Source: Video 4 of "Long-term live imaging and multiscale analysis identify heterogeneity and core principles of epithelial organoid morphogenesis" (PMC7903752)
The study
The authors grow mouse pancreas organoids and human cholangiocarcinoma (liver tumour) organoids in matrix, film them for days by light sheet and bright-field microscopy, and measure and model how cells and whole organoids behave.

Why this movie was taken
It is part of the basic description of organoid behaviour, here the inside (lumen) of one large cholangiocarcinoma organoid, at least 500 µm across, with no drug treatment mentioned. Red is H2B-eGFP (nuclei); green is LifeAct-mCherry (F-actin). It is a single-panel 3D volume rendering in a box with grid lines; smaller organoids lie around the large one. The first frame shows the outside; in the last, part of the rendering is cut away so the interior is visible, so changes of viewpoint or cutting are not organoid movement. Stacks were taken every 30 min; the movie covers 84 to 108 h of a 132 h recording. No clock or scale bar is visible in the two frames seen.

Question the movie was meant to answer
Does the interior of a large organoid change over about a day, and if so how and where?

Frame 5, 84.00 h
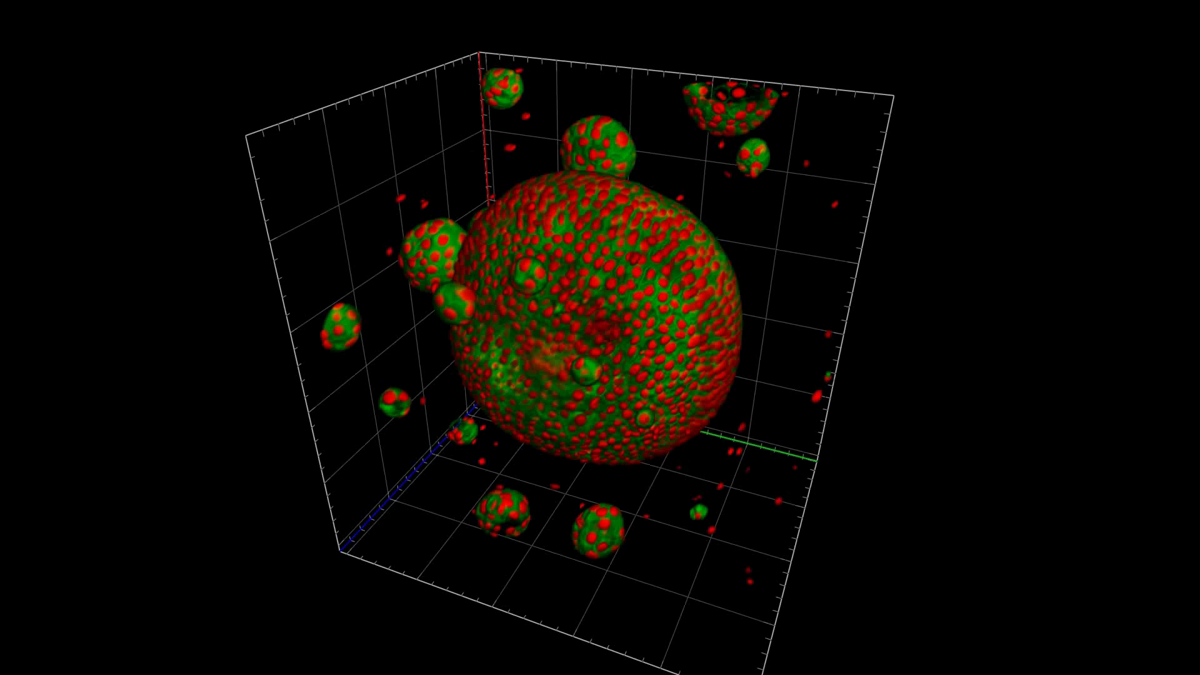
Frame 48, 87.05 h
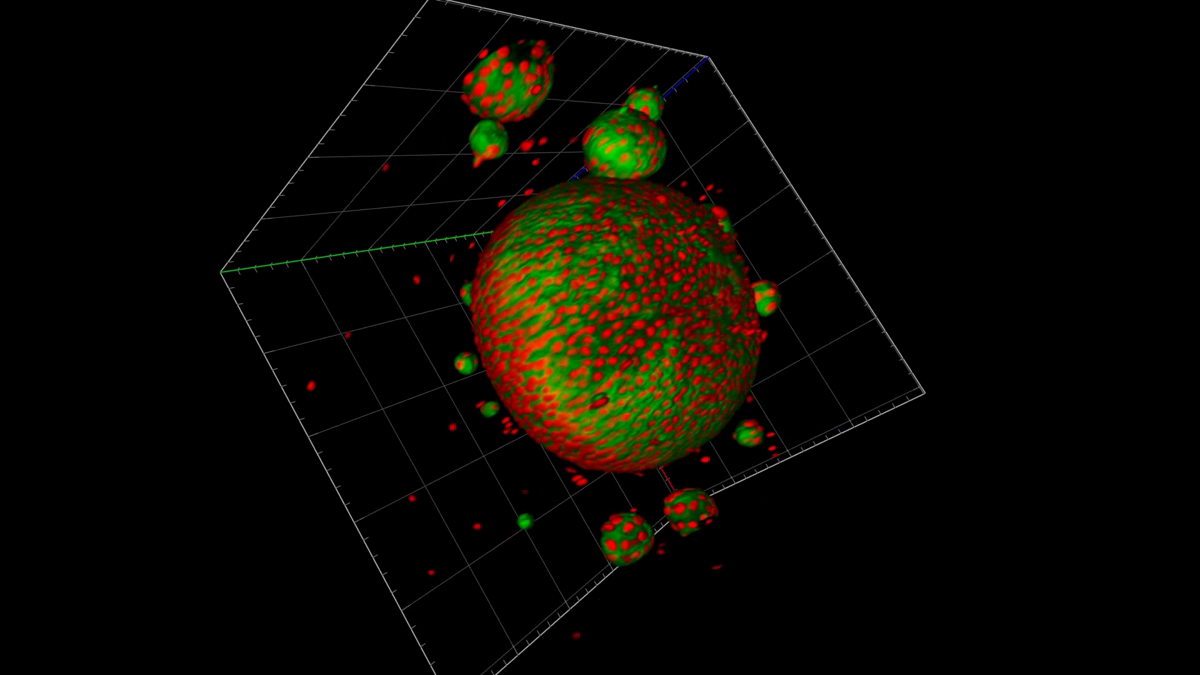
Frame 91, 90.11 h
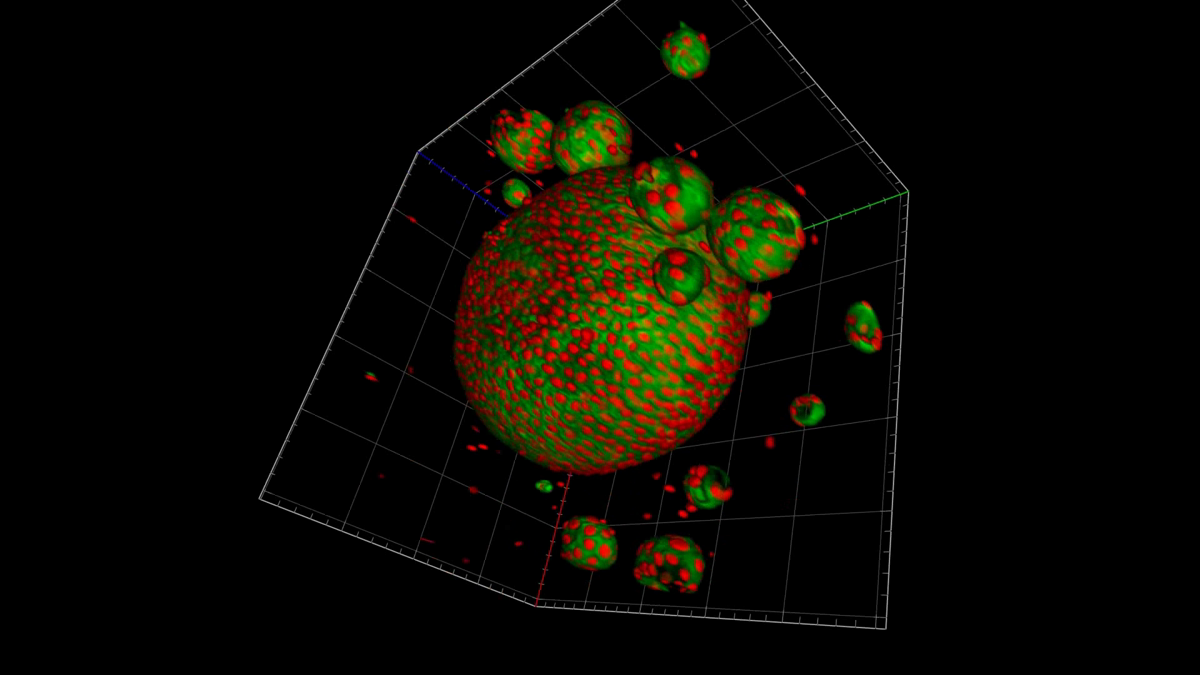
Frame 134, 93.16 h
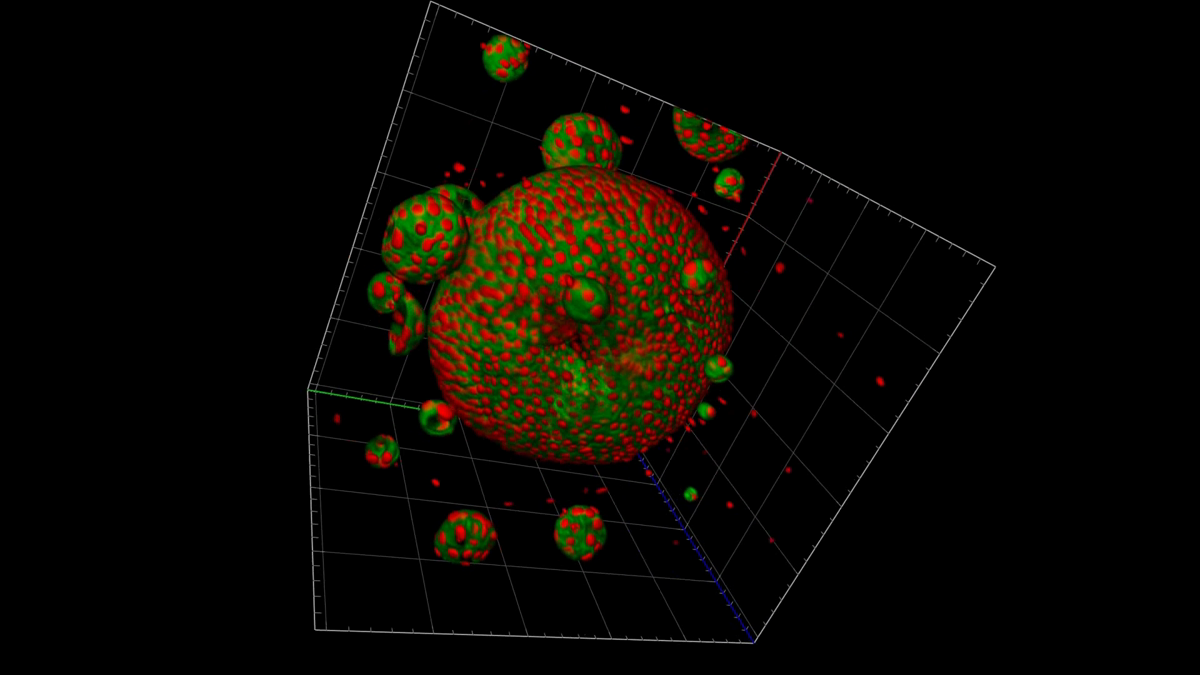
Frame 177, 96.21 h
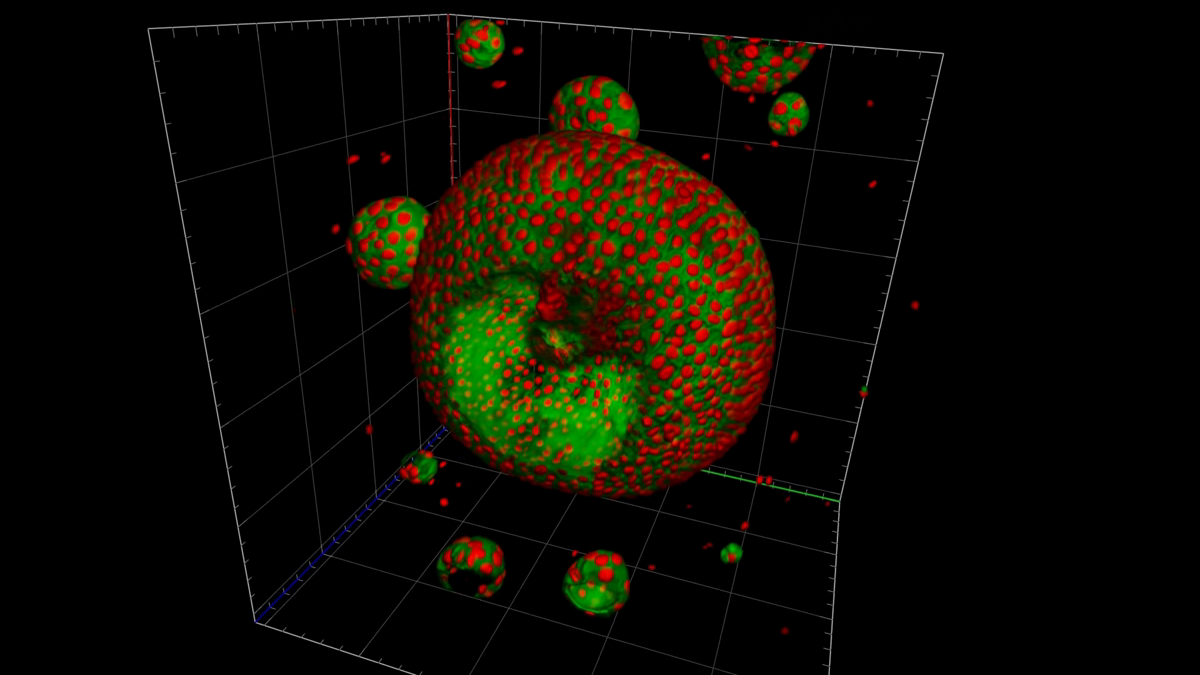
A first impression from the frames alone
The large organoid may be ring-shaped: a column joins two facing dimples, so the lumen may encircle it. Seen: one face has a real hollow, and a column of tissue runs inward from it. The opposite face has its own uneven, dim area with a LifeAct swirl. Inside, the column's flank is LifeAct-covered like the apical wall, and it flares toward the far wall. Inference: the column may be infolded epithelium with its apical side facing the lumen and its basal side, perhaps with matrix, in its core. The organoid would then be closer to a torus or a pillared cyst than to a simple sphere. Fusion of neighbours around a gap, or opposed folds that met, could produce this.

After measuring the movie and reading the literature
Tissue column crosses the organoid, then thins
In the one large tumour organoid that could be checked, a column of tissue crossed the fluid space from wall to wall and then thinned, which the authors already show; only the funnel-like look of the column's upper end is undescribed, and its cause is untested.

What could not be tested comes first. No basal, junctional or matrix marker was imaged, only one cut direction is shown at the upper end, and no movie of this organoid starts before 84 h. So neither the column's basal core nor its origin can be settled, and everything rests on one organoid.

Within that one organoid the geometry is clear. The first reader guessed from an end-on view that a column joins opposite walls and that the lumen encircles it. Video 5 shows the same recording cut from the side, and the column runs from the upper wall to the lower wall. Its flanks carry the LifeAct surface of the luminal wall. This excludes a column that ends freely at the start of the sequence. The matching pair of dimples is weaker: one face has a clear hollow, the other only a dim area and a swirl.

The column does not stay as it was. Its neck fell from 21 to 7 pixels between frames 141 and 293 while the organoid grew on screen. That measure is rough, rose once on the way, and failed later; the column above the neck did not thin. The images show the hourglass plainly, and at frame 341 a thread remains.

Where the cut enters the upper end, two bright arms surround a dark wedge with no bright wall across its mouth. A monolayer dipping inward as a funnel is the simplest reading, but an enclosed pocket or a rendering hole is not excluded. Below the fork the stem looks filled, so a channel along its full length is unsupported.

Fusion of several organoids is the likeliest origin. Another pair opens its septum during fusion, yet that case leaves a receding rim and no column in the frames viewed. Infolding of one organoid remains possible.

The still times are unreliable. Sampled tour frames contain no time steps, and 31 steps follow from frame 207. The opening tour therefore appears to be one frozen time point. One mismatch remains: a strut that Fig. 2 shows broken at 91.0 h looks whole in the movie at about that time on my count.

The main result is already the authors': duct-like structures that form, retract and rupture in an organoid presumably made by fusion, with the same column and neck in Fig. 2. Ring-type topology from epithelial fusion is known in neuroepithelial organoids. What is left is a funnel-shaped upper end, seen once.

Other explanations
1. Infolding of a single organoid whose opposed folds met: fits the funnel and the one clear hollow; no formation frames; about 20%.
2. Solid cell cord without a basal core: fits the filled-looking stem and the thread-like neck; does not fit the fork, though saturation of the cut face could hide a seam; about 25% for the upper end, likely for the neck.
3. The dark wedge is an enclosed pocket or a low-signal rendering hole: not excluded, one cut direction only; about 25%.
4. Column ends freely in the lumen: excluded at the start by Video 5 and Fig. 2; may become true after rupture.
5. Clipping artefact for the column itself: excluded, two movies with different cuts and Fig. 2. Strut loss in the main movie could be clipping.

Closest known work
PMC7903752 (source, opened): nearest; same column, same presumed fusion origin and rupture. Left as new: only the forked, funnel-like upper end and the explicit ring topology.
PMC9928582 (opened in part): neuroepithelial organoids; fusion of one lobule with itself makes a passage and raises genus. Same: ring-type epithelial topology. Differs: tissue, many passages, and genus rises, whereas here the bridge thins.
PMC12238380 (abstract only): lumens in MDCK, pancreatic and epiblast systems end as one lumen; no pillar in the abstract.
PMC10273346 (abstract only): zebrafish ear projections fuse into pillars at canal hubs.
PMC12807866 (opened by keyword): no match for torus, bridge, septum, fusion or rupture.

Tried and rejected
Tests the basal-core claim needs that could not be run: laminin or integrin beta4 and ZO-1 staining, a matrix tracer, a second reslice direction, frames before 84 h. SIFT matching failed (library lacks it); replaced by optical-flow residuals with later frames as positive control. Automatic column width failed from frame 301 and was noisy elsewhere. Strut loss in the main movie was not taken as rupture, because the clip seems to keep advancing (a neighbour is progressively cut). Pole dimples were not measured.

